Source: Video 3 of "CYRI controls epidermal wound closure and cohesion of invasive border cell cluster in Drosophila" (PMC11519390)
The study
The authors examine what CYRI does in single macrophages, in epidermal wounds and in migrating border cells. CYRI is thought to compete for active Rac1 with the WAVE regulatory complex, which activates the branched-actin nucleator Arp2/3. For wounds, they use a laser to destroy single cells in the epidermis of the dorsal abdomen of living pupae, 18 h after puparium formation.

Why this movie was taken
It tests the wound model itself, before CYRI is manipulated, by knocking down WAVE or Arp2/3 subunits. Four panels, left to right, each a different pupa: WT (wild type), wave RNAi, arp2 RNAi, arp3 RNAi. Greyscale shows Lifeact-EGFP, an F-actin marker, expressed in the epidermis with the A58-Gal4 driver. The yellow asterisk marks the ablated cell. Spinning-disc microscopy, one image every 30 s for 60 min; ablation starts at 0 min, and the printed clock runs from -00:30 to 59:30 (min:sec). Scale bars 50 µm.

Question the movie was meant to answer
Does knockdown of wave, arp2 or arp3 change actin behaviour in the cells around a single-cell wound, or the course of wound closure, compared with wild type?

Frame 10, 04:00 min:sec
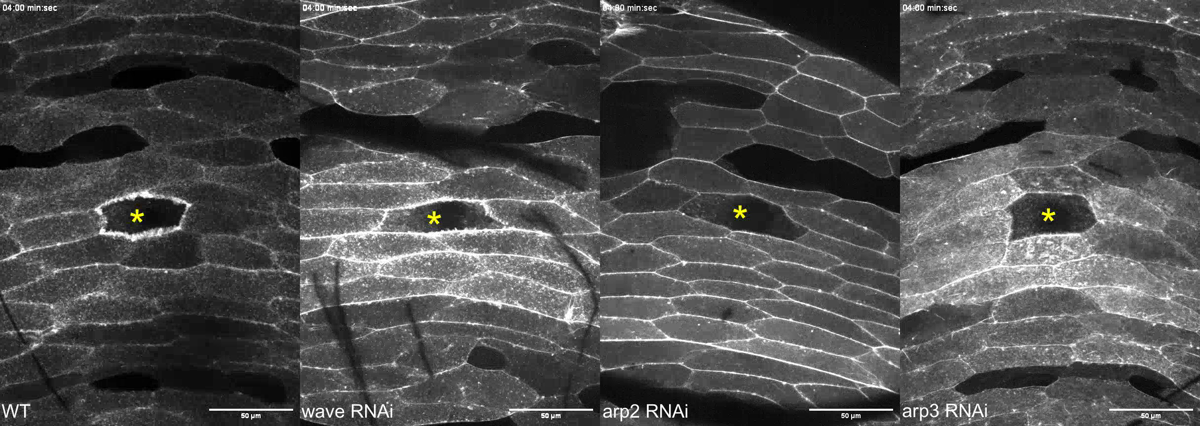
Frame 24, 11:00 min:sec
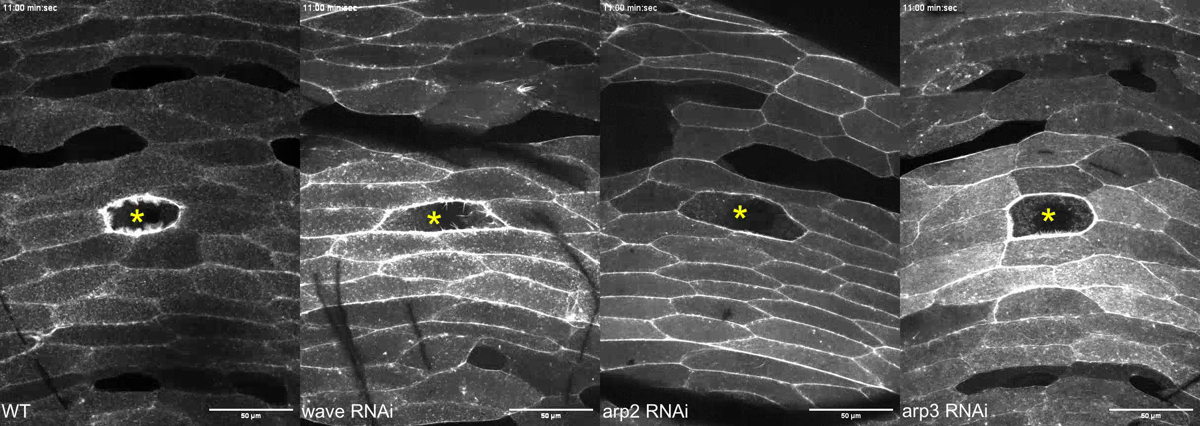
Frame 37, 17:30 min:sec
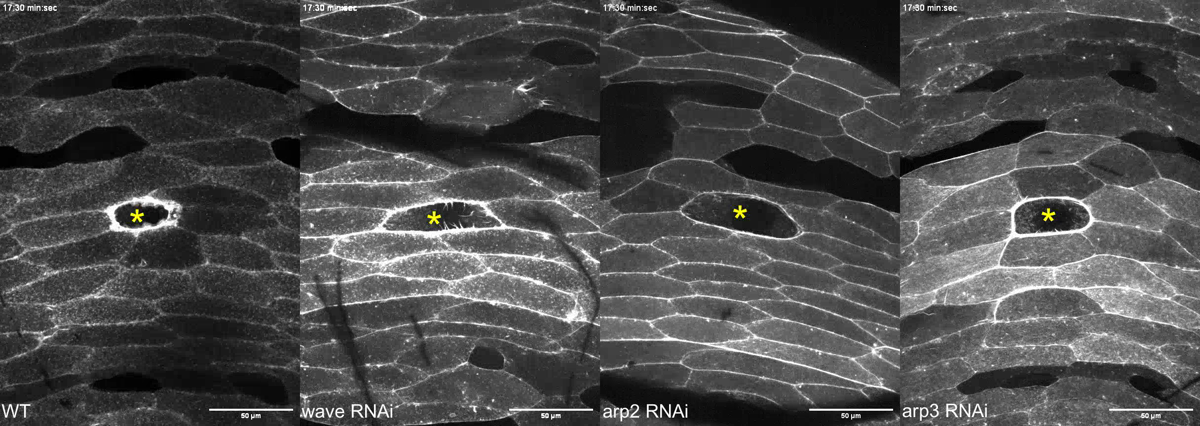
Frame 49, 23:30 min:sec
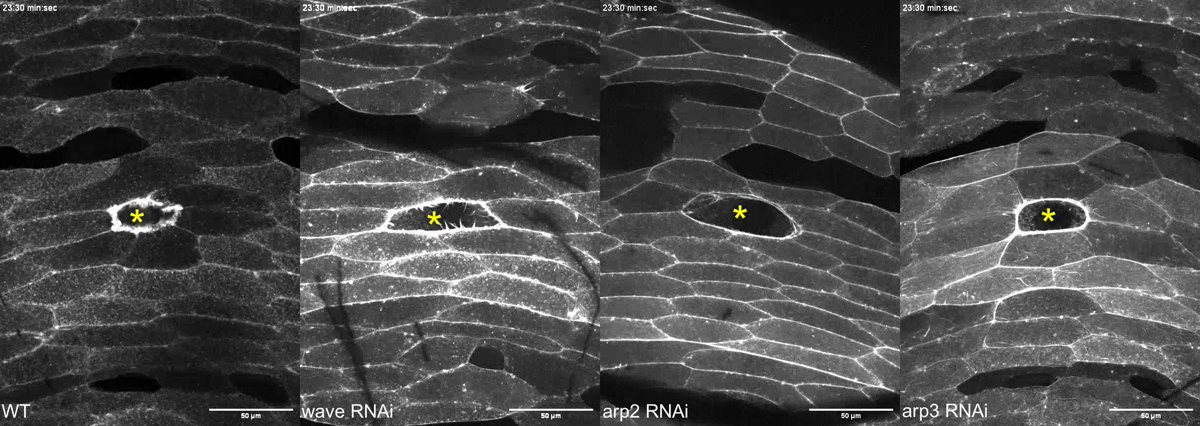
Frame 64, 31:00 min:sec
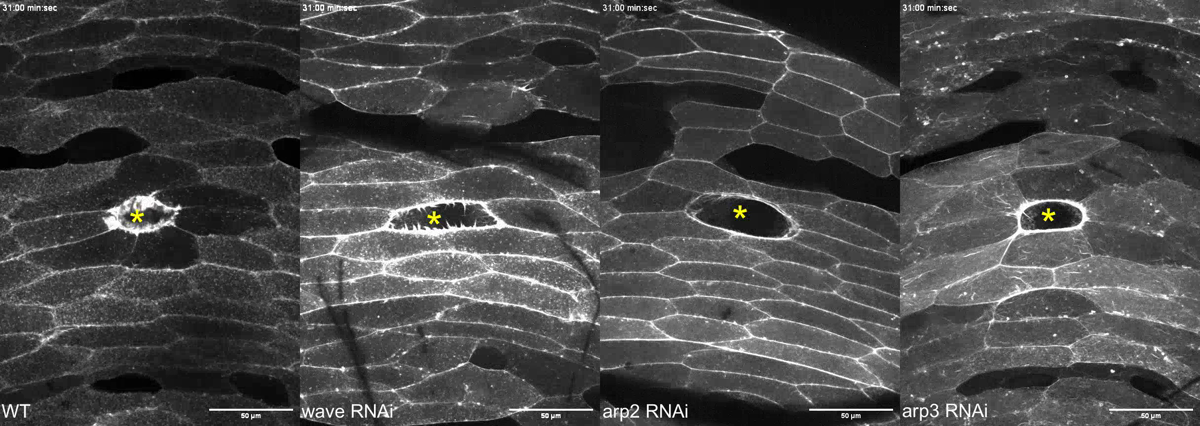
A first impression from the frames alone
First-row wild-type cells lose surface actin across the whole cell, with the change stopping at cell borders. Seen: the punctate apical Lifeact thins gradually over the whole surface of the cells touching the wound, most clearly above, below and to the right. Cells one row out keep dense puncta, so brightness steps abruptly at shared junctions. The change lasts to the end, long after the ring itself has dimmed. Inference: each wound-edge cell may spend a limited pool of actin, Arp2/3 or active Rac1 on its wound edge, so the response is set by contact with the wound rather than by distance. This fits the proposed competition for active Rac1. Flattening of stretched cells, or lower starting expression (the lower right neighbour was already dim before ablation), could explain part of it.

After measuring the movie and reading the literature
Wound-touching cells lose their surface actin
After one cell in a fly pupa's skin is killed, the cells touching the hole lose roughly a third to two thirds of the actin signal over their surface in the wild-type film while the next row keeps most of it, but the timing does not fit a simple story in which that actin is spent on building the ring.

When one epidermal cell is killed in the wild-type pupa, its neighbours do lose actin signal over their surface. Against each region's own value just after ablation, 7 of 7 first-row regions fell to 0.35-0.66 by about 30 min, while 7 of 7 second-row regions stayed at 0.89-1.26. The loss comes later than the reader said, mainly after 14 min, and partly recovers. The bright first frame is a display or exposure change and is not used.

It repeats. In hand measurements of this and three other pupae, 20 of 23 first-row regions lie below every second-row region. All 7 further Lifeact pupae have automated first-to-second-row ratios of 0.76-0.85, one of them not significant and one only relative to a panel that brightened overall. The border is usually sharp but not always: 7 of 10 profiles step there, all 4 in wild type; one V5 profile shows none. Second rows also dim somewhat in V5, and long cells are darker towards the wound.

Tests that are missing come first when asking why. There is no neutral marker, no z-stack and one pupa per genotype. The available stand-ins are mixed: first-row MBT-GFP is unchanged in control (1.03), but Abi-GFP (0.87) and MBT-GFP in cyri RNAi (0.90) drop a little. Thinning may explain that much, but hardly the wild-type loss. The loss is weaker in wave and arp2 RNAi, yet still 0.86-0.87 by the end, so a need for Arp2/3 is not shown.

The proposed mechanism is doubtful. In wild type and two V5 pupae the ring is at or near its peak while interiors are still at 0.87 or above, and both then decline. In the CYRI-overexpressing pupa, however, the ring recovers while interiors fall, as spending would predict. I favour a later dismantling or redistribution of medial actin, at about even odds. Junctions away from the wound rose in only 4 of 10 profiles. The effect is present in cyri mutants and with CYRI overexpressed; competition for active Rac1 is untested.

The source paper's wound figures (4, 5, S3) and the passages read plot wound size, lamellipodia and margin sensors, not this loss. The nearest paper opened shows actin moving from the cell body to the leading edge only in fused cells touching a notum wound; the same lab earlier proposed reorganisation of the cortical actin layer in this model. This is a real observation and a new case of a known kind, with its cause open.

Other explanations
1. Limited pool spent on the wound edge (first reader): about 0.2. For: V4 OE timing; loss weaker in wave and arp2 RNAi; first row plus wound sum rises to 1.26 and returns to about 1.0. Against: WT and both V5 pupae, ring built first. Saturation (up to 426 px) prevents a true balance. 2. Flattening or stretch: about 0.15. For: first-row Abi-GFP 0.87 and cyri RNAi MBT-GFP 0.90 of second row, about the size of the wave/arp2 effect. Against: MBT-GFP control 1.03; closing the hole could dilute neighbours by only 16-19% by my area estimate (inference, not a segmentation), against 34-65% lost in WT. 3. Focus or tilt of the first row: about 0.1. Against: borders stay sharp. No z-data. 4. Ablation-laser bleaching: under 0.05; onset is delayed by minutes. 5. Low starting expression: does not explain it; each region is normalised to itself.

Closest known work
PMC13597085 (opened), fly pupal notum: actin-GFP stays uniform in syncytia without wound contact (n=2) and moves to the leading edge in those with contact (n=10). Same: contact-dependent emptying of the cell body. Left as new: Lifeact, single-cell wounds in abdominal epidermis with no fusion seen here, a row-by-row measure, and loss mostly after ring assembly in 3 of 4 pupae. PMC9076686 (opened), same lab and wound model: proposes calcium-driven reorganisation of the existing cortical actin layer for lamellipodia; delayed first-row loss not in the passages read. Not opened: Antunes et al. 2013, cited in PMC13597085 and recalled as describing actomyosin flow to the margin (38 failed to find it), which could lower novelty; PMC6826034 and PMC7132776 (abstracts only).

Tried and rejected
Frame 1 as WT baseline (different brightness). Automatic watershed alone: it breaks cells into pieces, misses some of the darkest cells, misassigns some rows, and its WT second-row range is wide (0.57-1.30). V5 mutant ROI at (250,290) lay on the ring (1.77 at frames 71-90) and is discarded. A full actin balance (saturation). Strict border-limited loss and general far-junction reinforcement: both narrowed after counting profiles. Claim that loss needs Arp2/3: hand ROIs put 3 of 5 first-row regions below all second-row regions in both wave and arp2 RNAi, so loss is weaker, not absent. V5 ring sums may include transient bright interiors within the mask.

